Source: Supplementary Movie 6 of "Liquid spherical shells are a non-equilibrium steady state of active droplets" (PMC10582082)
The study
A cell-free synthetic system. A carbodiimide fuel (DIC) converts a peptide into a short-lived activated form that binds the polyanion polystyrene sulfonate (pSS) and phase separates into liquid coacervate droplets; the activated peptide falls back by hydrolysis. The authors study how such "active" droplets behave when fuel is supplied continuously.

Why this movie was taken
It follows one large droplet inside a microreactor, a surfactant-stabilised water droplet in fluorinated oil. The water holds 10 mM peptide precursor and 5 mM pSS in 200 mM MES buffer, pH 5.3; the oil holds 0.5 M DIC, which diffuses in to keep a steady state. The dye sulforhodamine B (0.1 µM) marks coacervate material, shown on a black-orange-yellow scale (brighter is more signal). Single-panel confocal time-lapse; the optical plane is not stated for the movie, but is probably an XY plane near the reactor bottom. Imaging began 1 h after fuel addition; the printed clock runs from 0 to 45 min over 46 frames, about 1 min apart. Scale bar 20 µm.

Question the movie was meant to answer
Does a large, continuously fuelled droplet change in size, shape or internal distribution of material over time, and if so, how?

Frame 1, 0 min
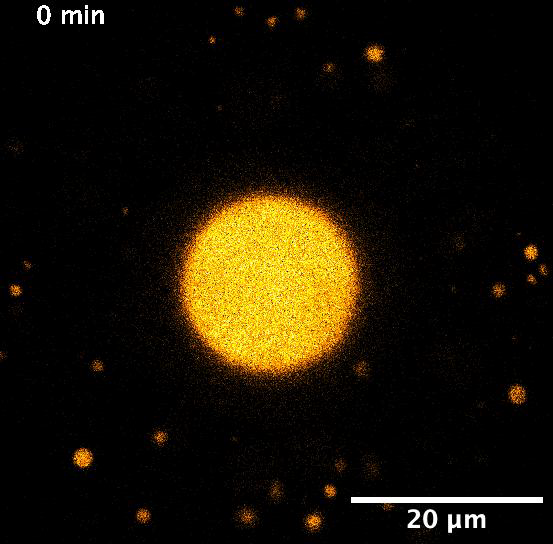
This is a chemically fuelled, cell-free condensate. DIC diffuses from the surrounding oil into the aqueous reactor and activates the peptide, probably by converting its acid groups to an anhydride; losing negative charge would let the peptide bind the polyanion pSS and condense with it. Water hydrolyses the activated peptide back to precursor, so the droplet persists only while new activated material replaces what decays. If activation occurs mainly in the dilute phase, where fuel and precursor meet, the droplet must be fed across its surface while deactivation runs throughout its volume. Size then matters: a small droplet is easily supplied to its centre, whereas a large one might not be. The movie tests whether that balance holds a large droplet steady or reshapes it.

An hour after fuelling, the large droplet is a liquid, filled body: about 18 µm across, round as surface tension dictates, with sulforhodamine B spread evenly to the centre and no visible core or cavity. Droplets of roughly 1–2 µm lie mostly at a distance, leaving its surroundings sparse. It has probably grown by fusing with neighbours or by drawing down local activated peptide; one frame cannot separate these. Nor can it show whether the even interior is a steady state.

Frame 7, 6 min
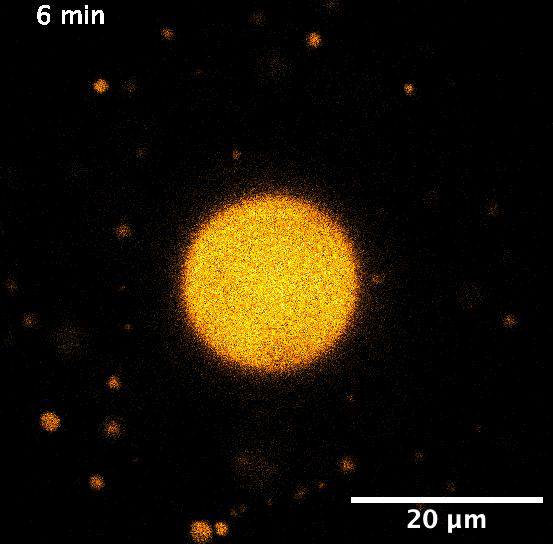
The large droplet is holding its size, so gain of activated peptide and loss by hydrolysis appear close to balanced over these six minutes. It stays about 18 µm across, round and filled to the centre. Its sulforhodamine B signal dips slightly but fairly evenly, which could be bleaching, a small focus change or mild dilution of the material; no core or cavity is emerging. If its centre is undersupplied, the shortage has not yet reshaped the droplet.

The small droplets remain mobile, changing position between frames a minute apart and drifting through focus. Micrometre-sized droplets in water could diffuse several micrometres in that time, so no directed flow is needed. A few come close to the large droplet, but no merger is caught. Fusion could still be feeding it unseen: a 1.5 µm droplet would add under 0.1% to its volume, far too little to show as growth.

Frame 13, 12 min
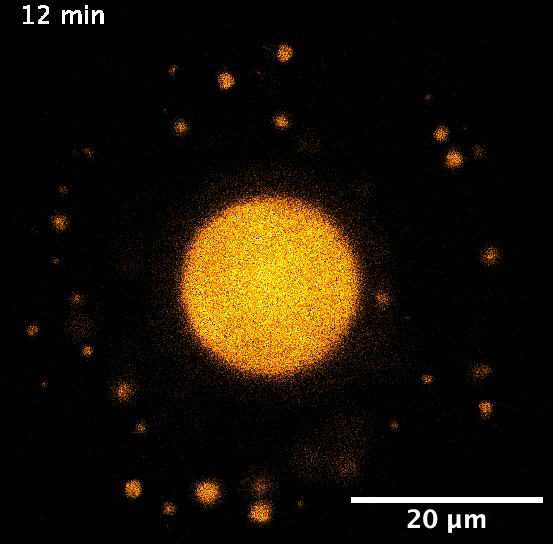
The large droplet remains close to steady state, with activation and hydrolysis still nearly matched. It is round and filled, and its section stays at about 18.4 µm across, with no net change since the start. Sulforhodamine B reaches the centre undiminished and is, if anything, slightly brighter there than toward the edge, so no core shortage shows in the material's distribution, although the dye reports coacervate, not activated peptide itself.

The sparse zone around it also persists, even as the small droplets reshuffle every minute. Free diffusion should blur such a gap within minutes, so something probably maintains it. The large droplet could be consuming nearby activated peptide and starving small neighbours, or capturing those that approach. Geometry is a rival: dense droplets settled on a curved reactor floor would appear as a ring where the optical plane cuts that floor. Occasional small droplets within 2–3 µm of the large one show the exclusion is incomplete, and no fusion is visible.

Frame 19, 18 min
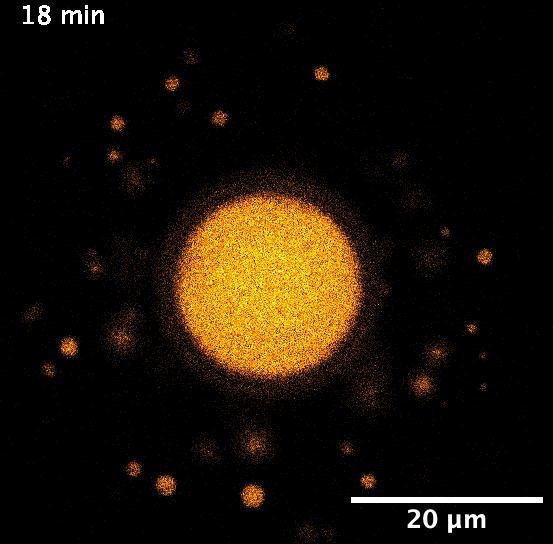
The large droplet's section is just beginning to widen, so gain of activated peptide may be starting to outpace hydrolysis. It stayed at 18.3–18.6 µm for most of this interval and reached about 18.9 µm only in the last minute or two. If the droplet is a growing sphere, that adds about 8% in volume, equal to roughly 150 droplets of 1.5 µm. One small droplet passes within about 2 µm of its rim at 16 min and is not seen there a minute later, but fusion on the required scale is unlikely, and uptake of dissolved activated peptide is the better guess.

A focus shift is a serious rival: the halo around the droplet is becoming tighter and clearer, probably out-of-focus light from its wider part, so the plane may be moving toward the equator.

Inside, sulforhodamine B is slightly dimmer, mostly evenly, which bleaching or dilution could explain. The centre remains filled, with no core or cavity.

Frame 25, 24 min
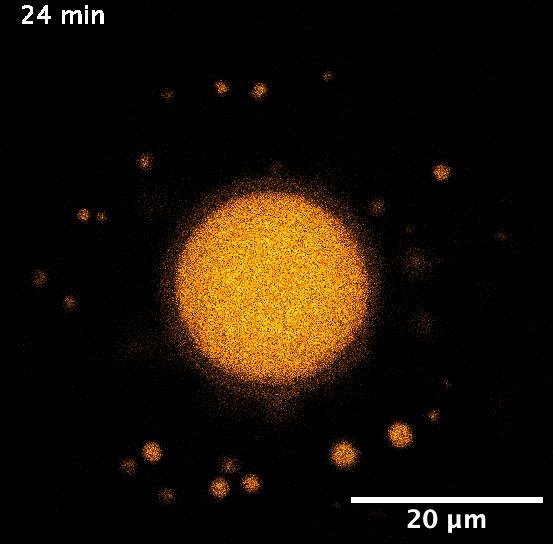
The large droplet's section is widening gradually, from about 18.9 to 19.7 µm, so activation may be outpacing hydrolysis, but a shift in optical plane now looks at least as likely. If it is a growing sphere, this step adds roughly 13% in volume. Yet the halo's outer limit has moved little while the bright section has expanded into it, as expected if the droplet and the focus shift relative to each other so that the plane cuts nearer the equator.

One small droplet touches the rim at 19 min and is no longer visible there a minute later. It may have fused or drifted out of focus, but fusion would need over a hundred 2 µm droplets to supply that volume.

Sulforhodamine B dims further yet still fills the interior, with no core or cavity. If growth is real, dilution by water uptake joins bleaching as an explanation; the peptide supply still shows no visible failure at the centre.

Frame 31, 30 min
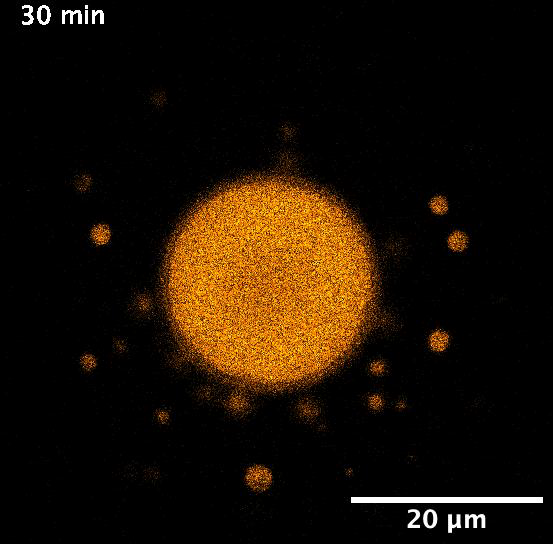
The large droplet's interior is no longer even: its centre is losing coacervate material, the first visible sign that supply there may be falling behind hydrolysis. Sulforhodamine B was uniform at 24 min, but a faint central dimming appears at about 27–28 min and strengthens into a diffuse, darker patch by 30 min, roughly a tenth below the outer region. Uniform bleaching cannot explain that pattern. Probably, activated peptide entering through the surface now hydrolyses before enough reaches the core, so less peptide holds pSS there. The gradual edge suggests thinning, not yet a separate water-filled cavity.

The section has also widened from about 19.7 to 21.4 µm, lengthening the path to the centre if the droplet is truly growing. But the halo's outer limit still barely moves, so the plane may be approaching the equator and revealing an older core, or losing signal through a thicker droplet. Small droplets now lie closer to the rim, weakening the case for a strictly maintained exclusion zone; no fusion is clear.

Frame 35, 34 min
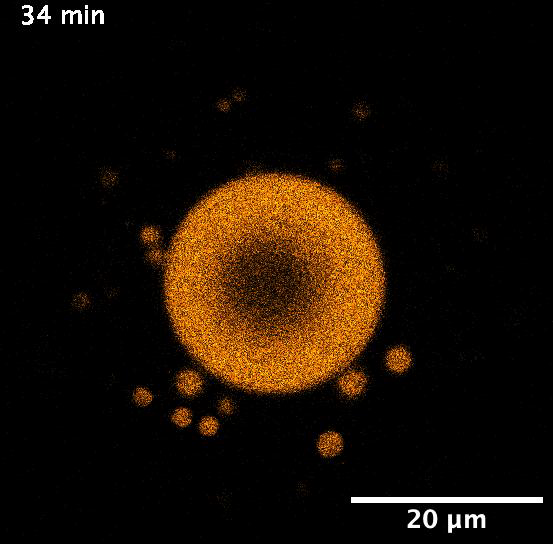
The large droplet is hollowing from its centre, as expected if activated peptide now hydrolyses there faster than diffusion from the surface replaces it. Deactivated peptide no longer holds pSS, so the core probably loosens and takes up water while the fed outer layer stays condensed. Sulforhodamine B falls there every minute, fastest after 31 min, leaving a depleted centre roughly 10 µm wide within a bright, thick shell. The core still grades into the shell, so a separate dilute phase with its own interface is not yet evident.

Small droplets up to about 3 µm stay filled in the same medium, supporting a size-dependent supply limit, though a tiny core would be unresolved. Several lie against the rim, so the earlier exclusion zone was not a lasting barrier.

The section reaches about 23 µm, but its rim has sharpened as the halo vanished, so much of the earlier apparent growth was probably the plane nearing the equator. That shift could also be exposing an older core, so the timing of hollowing remains uncertain.

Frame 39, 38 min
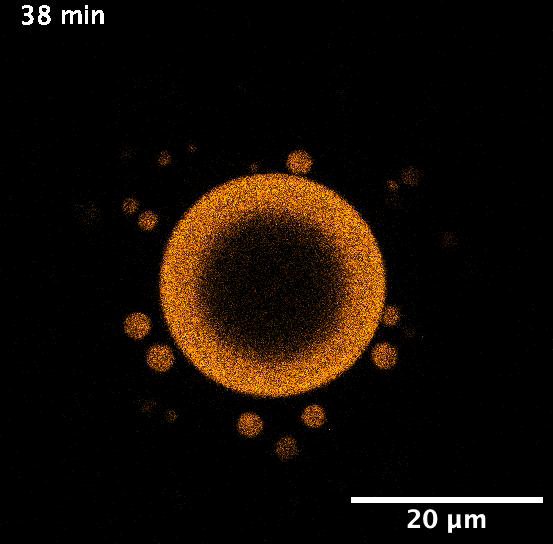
The large droplet is turning into a hollow shell, probably because activated peptide hydrolyses before it can diffuse more than a few micrometres inward. Its depleted core widens every minute, from roughly 10 to 15 µm, leaving a shell about 4 µm thick. Sulforhodamine B in the core is now only slightly above the outside medium, so the centre probably approaches a dilute, water-rich phase. The core's border is steepening but still diffuse, so a true inner interface is not resolved.

The section's outer diameter rises only from about 22.7 to 23.4 µm. If that were just the plane reaching the equator, a cavity of fixed size would already have looked about 14 µm wide at 34 min, so hollowing in this interval is probably mostly real. Treated as a sphere, the droplet holds about 10–15% less sulforhodamine B than at 34 min, so some freed peptide and pSS may be escaping, though bleaching and the shifting plane could account for much of that.

Small droplets, under 3 µm wide, remain filled, consistent with short supply distances. One touches the rim at 36 min; its fusion is not shown.

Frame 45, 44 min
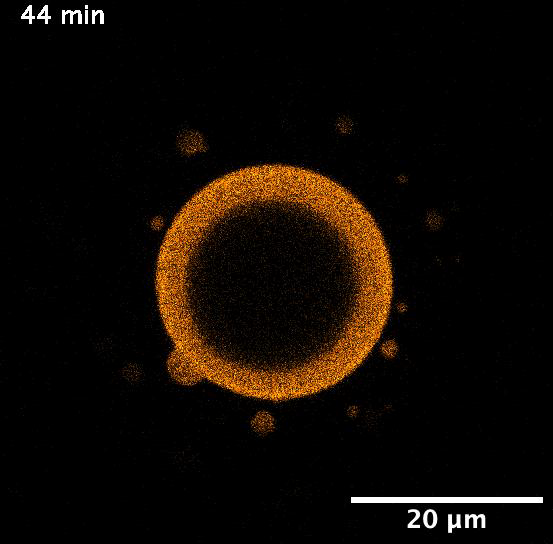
The droplet is now expanding as a hollow shell, probably because water fills the core where hydrolysed peptide has let go of pSS. Its core widens from about 15 to 18 µm while the outer diameter rises steadily from 23.4 to 24.6 µm, about 0.2 µm per minute, and the condensed shell thins from about 4 to 3.3 µm. The rim stays equally sharp for most of this time, so a shifting plane is a weaker explanation here. Treated as concentric spheres, the shell keeps its volume within error. Coacervate therefore seems to be redistributed outward as the core swells, with no clear further loss of peptide and pSS. Sulforhodamine B in the core approaches the outside level, and the border is steeper, consistent with a forming dilute phase and inner interface.

A small droplet bulges from the rim at 43 min and that site is smooth a minute later. Another, about 3.5 µm wide, overlaps the rim at 44 min. These may be fusions. Both are dimmer than the shell, but so are free small droplets, so their brightness cannot tell joining from overlap above or below the plane.

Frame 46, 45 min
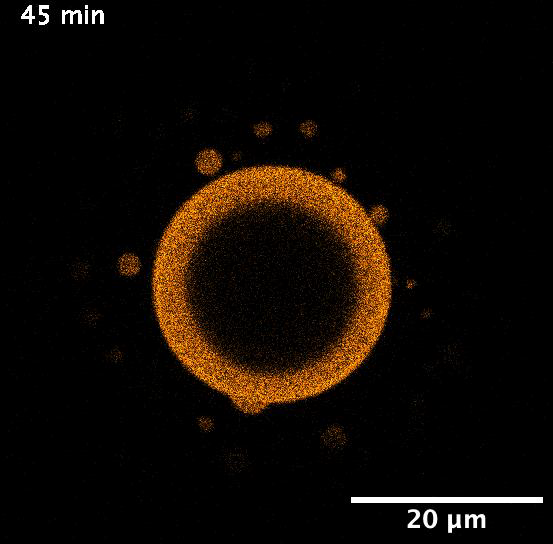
The droplet ends the movie as a hollow shell that is probably still swelling slowly. Its outer diameter, about 24.8 µm, is 0.2 µm larger than a minute earlier; that step alone is near the measuring error, but it matches the steady rate since 38 min. The core (near 18 µm) and 3.3–3.5 µm shell match 44 min within error, after core widening that had already slowed. Sulforhodamine B stays low in the core, but the inner border is still graded. The shell has therefore not been shown to reach a steady state, with surface supply balancing hydrolysis.

The droplet that overlapped the rim at 44 min is gone, leaving that site smooth, while a broad-based bump with no dark gap now sits elsewhere on the rim, dimmer than the shell like the bulge at 43 min. This could be a fusion in progress. It could be the small droplet that lay just outside there, or the earlier one displaced along the surface; overlap out of plane remains possible. Either would add under 1% to the shell's volume, so fusion hardly explains the remodelling. A supply limit from the surface remains the better explanation.

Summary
DIC diffusing in from the oil activates a peptide that binds pSS and condenses, while hydrolysis returns it to precursor throughout the droplet. The droplet therefore lasts only where fresh activated peptide arrives, probably mainly through its surface. In the imaged plane the large droplet stayed round, filled and about 18.4 µm across until about 17 min, then widened to 19.7 µm by 24 min. Sulforhodamine B then thinned at the centre (27–30 min), and the depleted core grew to roughly 10 µm by 34 min, 15 µm by 38 min and 18 µm by 44–45 min. The droplet ended as a shell 3.3–3.5 µm thick and 24.8 µm across. Supply failing to reach the centre is the likeliest cause: peptide hydrolysed there releases pSS, and water fills the core. Between 38 and 45 min the shell's volume barely changed, so the core probably expanded by pushing coacervate outward. Small droplets stayed filled. Related work likewise says droplets must exceed a threshold size before fuel gradients form within them and vacuoles appear (PMC13485242).

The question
The movie answers it partly. The internal distribution clearly changes: a filled section (0 and 12 min) thins centrally (30 min) and becomes a shell around a dilute-looking core (38 and 45 min). Shape changes inside only, since the outline stays round apart from passing bumps at 43–45 min. Outer size probably increases late, from about 23.4 to 24.8 µm between 38 and 45 min, at a steady 0.2 µm per minute with no plateau. Earlier growth and the onset of hollowing are uncertain, because the plane seems to have moved toward the equator and could have uncovered an existing core. From 34 min, however, the core widens faster than such a shift could explain. The mechanism is inferred, because fuel and activated peptide are not imaged, and only one large droplet is followed.

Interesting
1. The core's border stays graded while the outer edge becomes sharp, and the shell is brightest at its outer rim. Residual activated peptide may keep coacervate thinning inward, without a true inner interface, but optical blur could contribute. I am moderately unsure. Z-stacks, FRAP and a pSS label would help.

2. The core stays centred and the shell nearly even, whereas large droplets dissolving after a single dose of fuel, in a companion movie, form pockets that are mostly off-centre. Surface supply may hold the shell at a set thickness (fairly likely): a companion shell imaged from 3 h, under the same fuelling, keeps a wall near 3 µm while widening from about 28 to 31–32 µm. A companion droplet of about 4 µm stays filled for 38 min. Varying DIC supply or hydrolysis rate should change the thickness, and droplets of 5–20 µm would show the size at which hollowing begins.

3. Small droplets lie in a wide ring at first, about 25 µm from the large droplet's centre, and crowd the rim later, at about 15 µm. An easing depletion zone could do this, but I favour focus descending a curved reactor floor, which would also explain the widening section; the faint haze around the droplet contracts over the same period, as that predicts. Repeated z-stacks with the reactor wall labelled would decide, and would date the core's origin.

